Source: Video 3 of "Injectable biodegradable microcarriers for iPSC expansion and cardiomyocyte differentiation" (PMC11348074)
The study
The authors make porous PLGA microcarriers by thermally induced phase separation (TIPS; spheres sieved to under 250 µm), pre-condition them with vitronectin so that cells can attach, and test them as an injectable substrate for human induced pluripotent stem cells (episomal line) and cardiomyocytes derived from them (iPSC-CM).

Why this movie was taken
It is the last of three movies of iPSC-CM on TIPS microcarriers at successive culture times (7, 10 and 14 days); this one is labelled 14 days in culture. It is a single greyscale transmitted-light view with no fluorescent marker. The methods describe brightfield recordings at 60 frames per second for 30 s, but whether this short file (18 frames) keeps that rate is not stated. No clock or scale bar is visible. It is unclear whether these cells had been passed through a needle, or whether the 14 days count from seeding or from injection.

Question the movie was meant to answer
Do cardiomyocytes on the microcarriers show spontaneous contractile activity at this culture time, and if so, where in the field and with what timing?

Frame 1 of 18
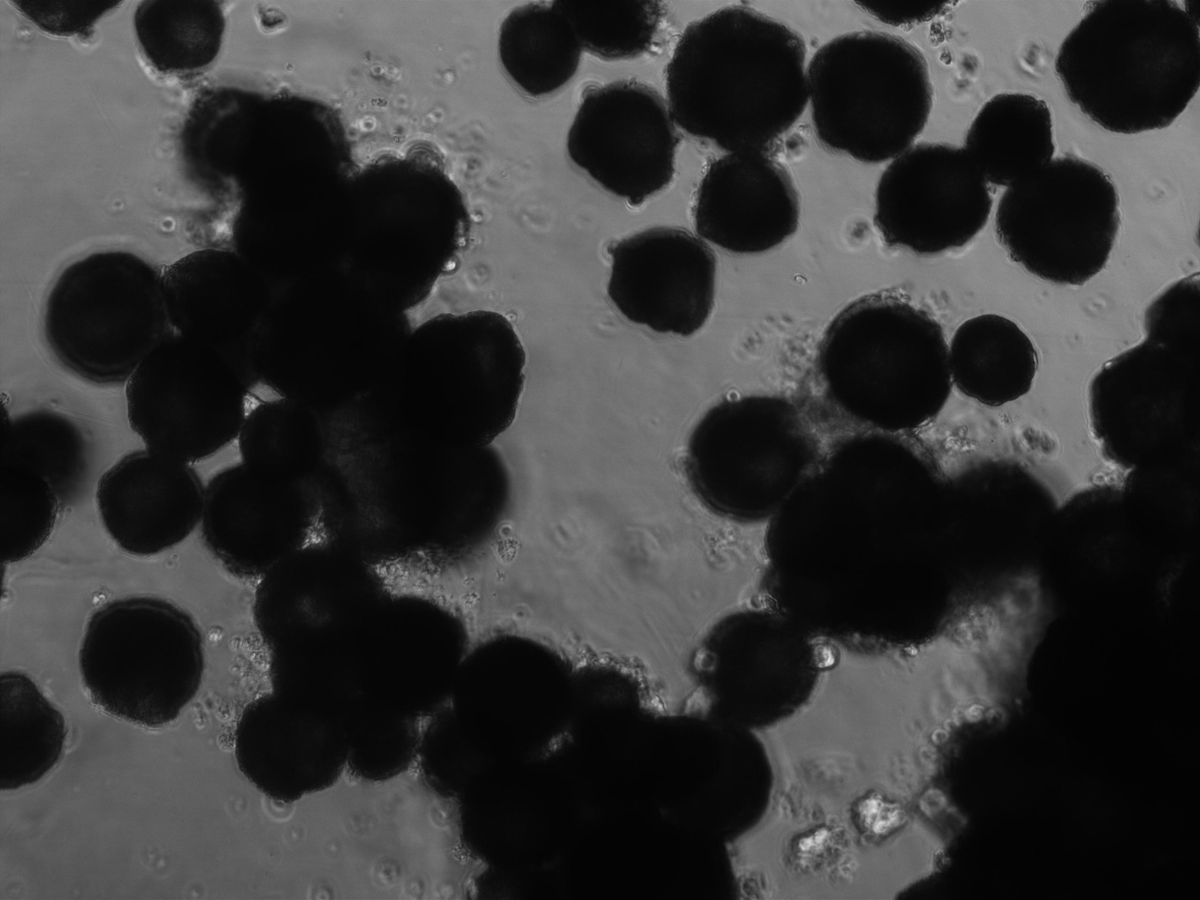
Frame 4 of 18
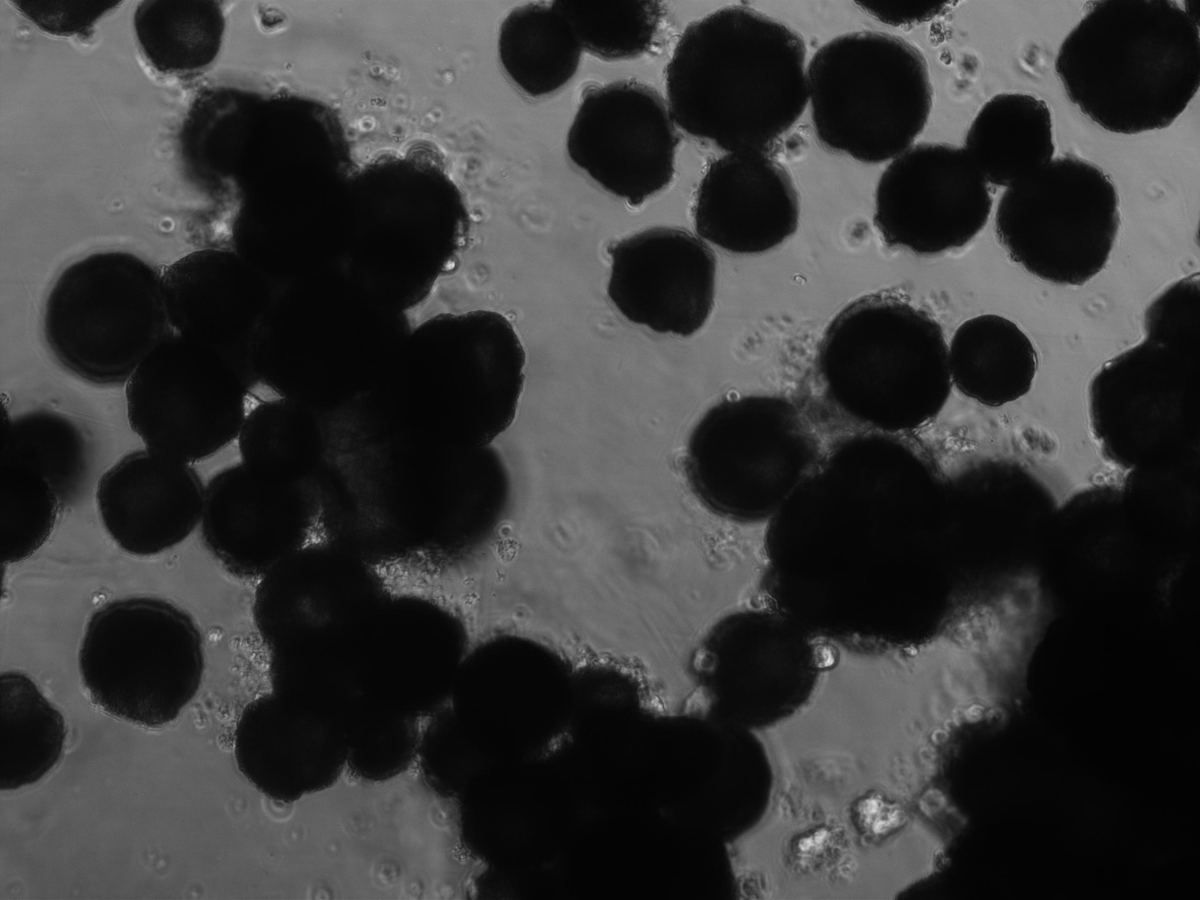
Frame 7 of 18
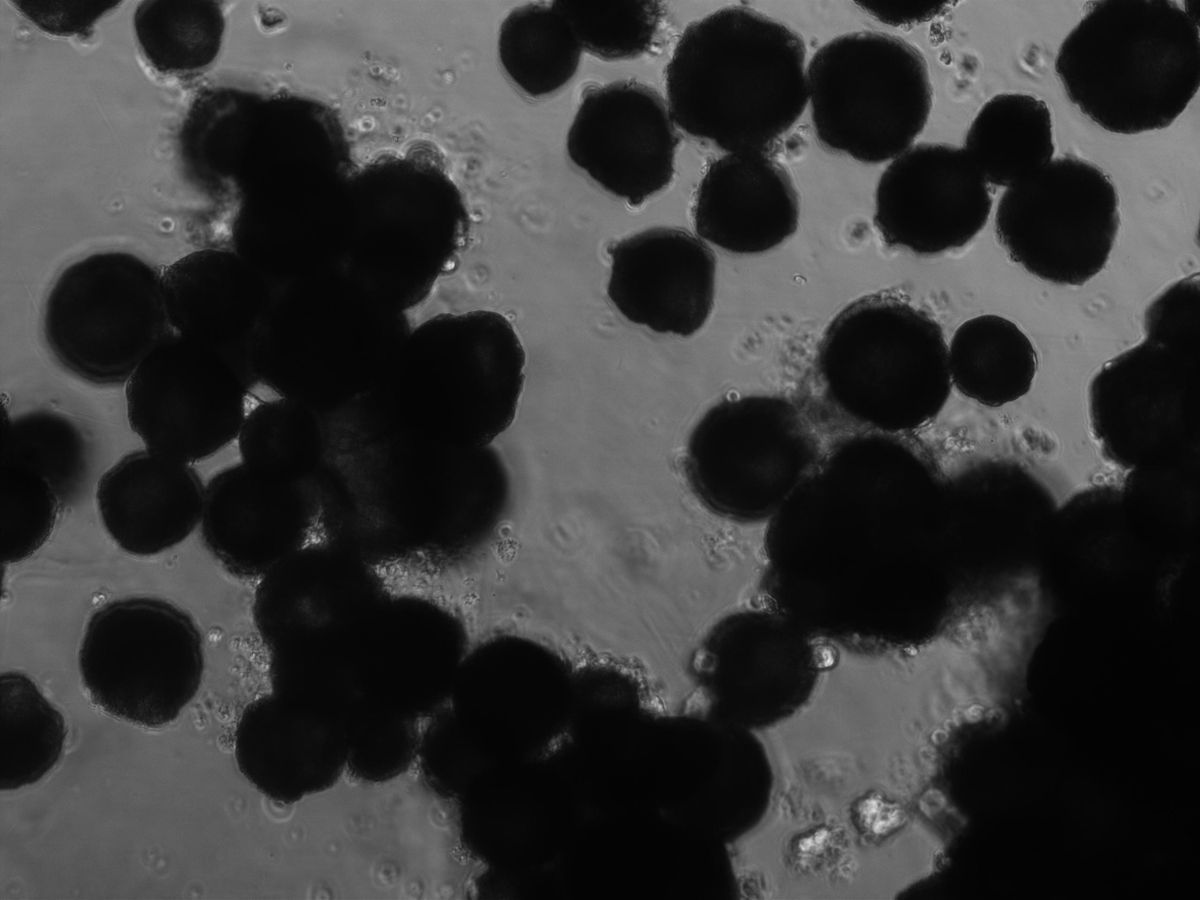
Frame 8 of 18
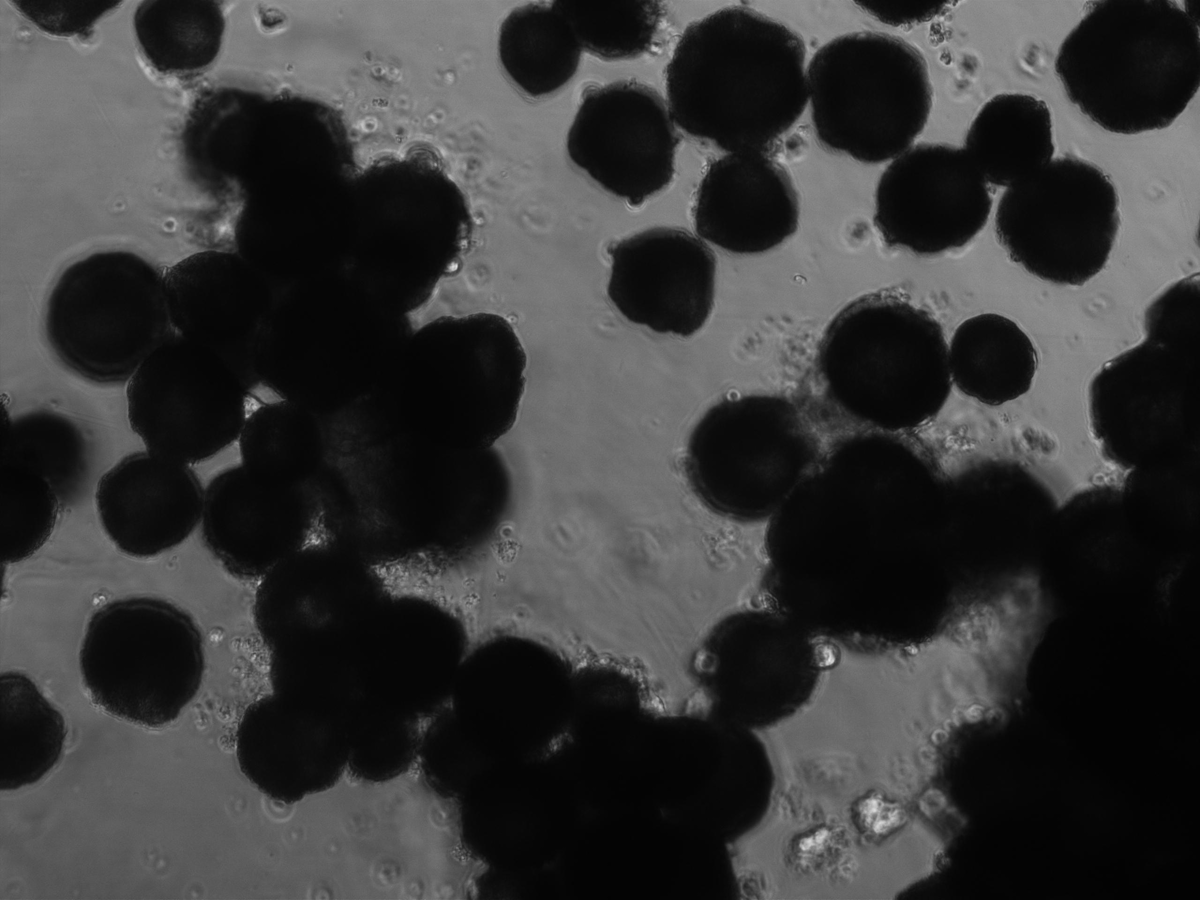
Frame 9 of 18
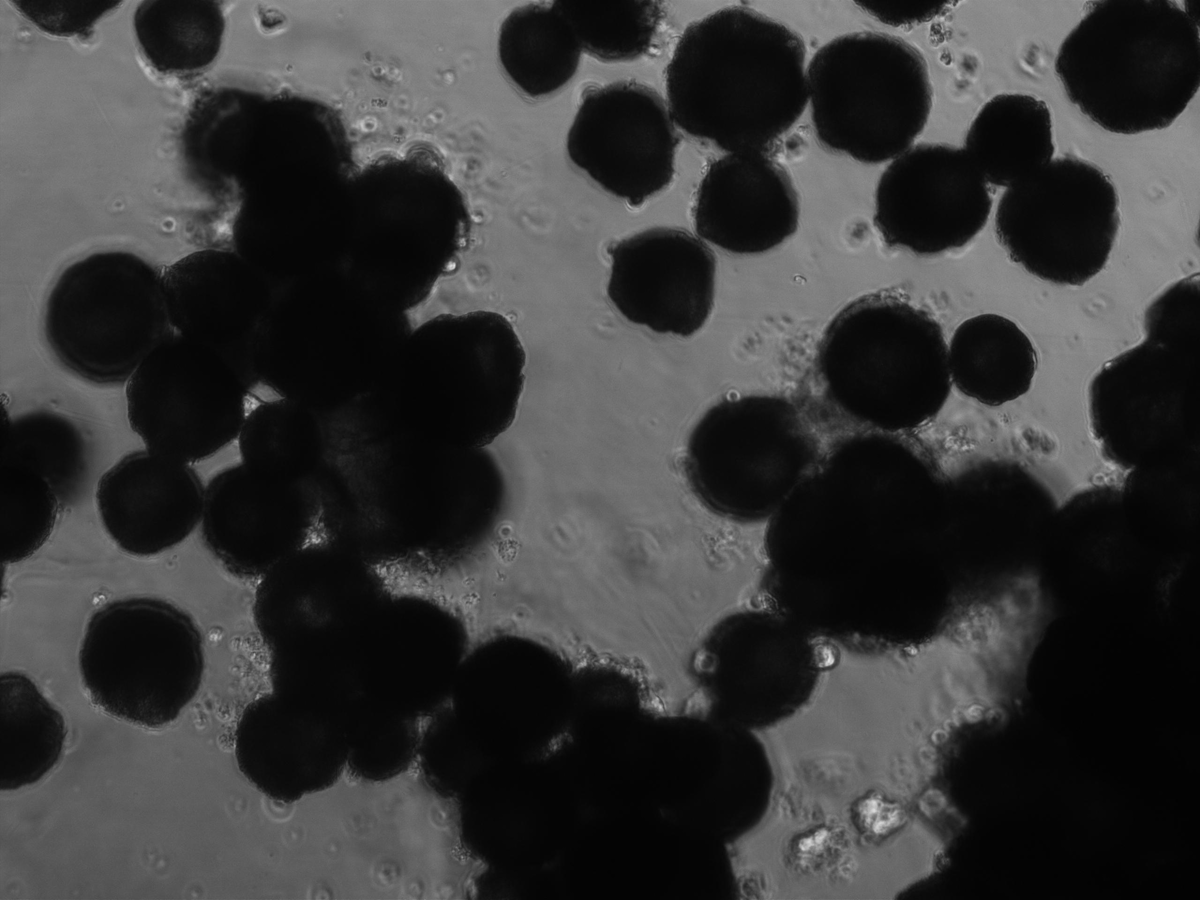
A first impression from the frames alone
The bridged pair does not appear to beat one-for-one behind the aggregate. Seen: the pair pulls strongly once, at frame 13, about five frames after the aggregate's main movement at frame 8. In frames 1 to 6 it stays near rest, although the upper aggregate seems to be finishing a relaxation in frames 1 to 3. Inference: if that tail belongs to an earlier aggregate beat, a pair following every beat at the same delay should have pulled by about frame 6. It did not. This favours an independent pacemaker, or conduction that sometimes fails, over a fixed delay through hidden tissue. The notes left those choices open. The weak point is that the opening creep could be settling rather than the end of a beat.

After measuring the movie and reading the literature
One bead pair skips a neighbour's beat
In one short movie, a small group of beads carrying heart-muscle cells contracted once, five frames after a large neighbouring clump, but not at that delay after what seems to be the clump's previous beat, so it probably was not following it beat for beat.

What cannot be tested comes first. The movie holds one pair beat, so its rhythm, and hence independence from the aggregate, cannot be measured; there is no electrical or calcium signal and no stated frame interval. The finding rests on one missing response: of two testable aggregate beats, one is followed by a pair pull five frames later and one is not, and the second of these is inferred from its tail.

The observation itself is sound. The pair's two main spheres keep their separation to within 0.07 px through frame 12, then change it by 1.83 px at frame 13. The cluster beneath scarcely moves, so this is internal shortening. Synthetic pulls placed in frames 4 and 5 were recovered, and 10% of the real pull would have been visible. The upper aggregate peaks at frame 8 and moves again at frame 18. There is no splice.

The motion in frames 1-3 is more likely a beat tail than settling. It repeats the spatial pattern of the frame-8 beat (r = 0.80), unlike free spheres, and its decay points to a beat near frame 0. One measurement goes against a whole-aggregate beat: the right lobe moves over 4 px after frame 8 but carries only 0.21 px at frame 1. The earlier event was therefore partial, and a pair tied to another part of the aggregate could still be following it.

The companion movies divide. In Video 2, one patch peaks 24, 30 and 37 frames after its touching neighbour in three isolated events, starts just before it in three others, and merges with it once. That rules out a fixed delay for that patch pair, though a long gap near the merged beat may mean resetting or a skipped beat. In Video 1, the left group peaks 7, 8 and 8 frames after the right group, which fits following with varying strength.

I favour an own pacemaker in the pair (about 60%) over intermittent response (about 25%); fixed one-for-one following is unlikely (about 8%).

The source text searched and figures viewed report beating, frequency and calcium timing, not timing between carriers. The nearest opened paper already describes cardiomyocyte clusters that are locally but not globally synchronous, and conduction delay and block between fused spheroids are known. What remains is a new setting, on thin counts. The full 30 s recording, if kept, would settle it.

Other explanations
1. Intermittent or strength-varying response of the pair to the aggregate (for example 2:1): about 25%. For: it predicts the same frames; Video 1's near-constant peak lag with varying strength (about 4.4, 0.5 and 2.6 px above baseline or less) resembles it; conduction through a fibroblast spheroid failed in 9 of 35 tissues. Against: Video 2's second patch sometimes leads. Not tested further; 18 frames cannot exclude it.
2. One-for-one following at a fixed delay: about 8%. For: it survives if the earlier event was confined to the upper aggregate and the pair follows another part, such as the right lobe, which lacks the tail. Against: no pull of 10% or more in frames 2-7.
3. The opening motion is settling or registration error: about 5%. Against: r = 0.80 with the beat pattern, absent in free spheres, decay like the later beat.
4. Passive motion of the pair, or splice: about 2%. Against: separation changes by 1.8 px while the cluster below moves only 0.3-0.4 px, and drift is continuous.

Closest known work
NEAREST, opened: PMC13405318. Label-free video of cardiomyocyte clusters finds local synchronous subgroups rather than one global rhythm. Same: neighbouring clusters in one field out of step. Differs: adherent clusters with measured rhythms over many samples. LEFT AS NEW: only the setting (cells on porous PLGA carriers), from one missing response and one drifting patch pair.
PMC5929561 (opened): conduction across a fibroblast spheroid delayed about 102 ms and blocked in 9 of 35 fused tissues. Gives a mechanism for rival 1; uses optical mapping and stimulation.
PMC4183116 (opened at the words beating, synchron and contract): embryonic-stem-cell cardiomyocytes on microcarriers; counts beating aggregates (53-74%). Those passages give no timing between aggregates.
PMC3123623, PMC8178324 and PMC8313529 (search openings only): fibroblast-linked networks, interval synchronisation after clustering, mechanical cooperation between spheroids.
PMC7076930 (search opening only).

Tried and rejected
Splice, repeats, drift and passive motion: tested and rejected. Settling: disfavoured. Failure to detect a pair pull: rejected down to 10% by synthetic injection.
Corrected from my first draft: Video 1 was counted as a repeat because onset lags vary, but peak lags of 7, 8 and 8 fit following, so it is now equivocal. Video 2 is no longer described as a steady slide through the cycle: relative tracking gives three isolated late events, three early shoulders and one merged event, with one long gap.
Not claimed: a pair interval. The lower sphere has a small opening residual (0.28, 0.16, 0.20, 0.08 px; pair template r about 0.5) that could be an older pair beat, but A-B separation change is at most 0.06 px.
Video 2 tile-energy maps were spoiled by brightness flicker and replaced by tracking with brightness fitting.

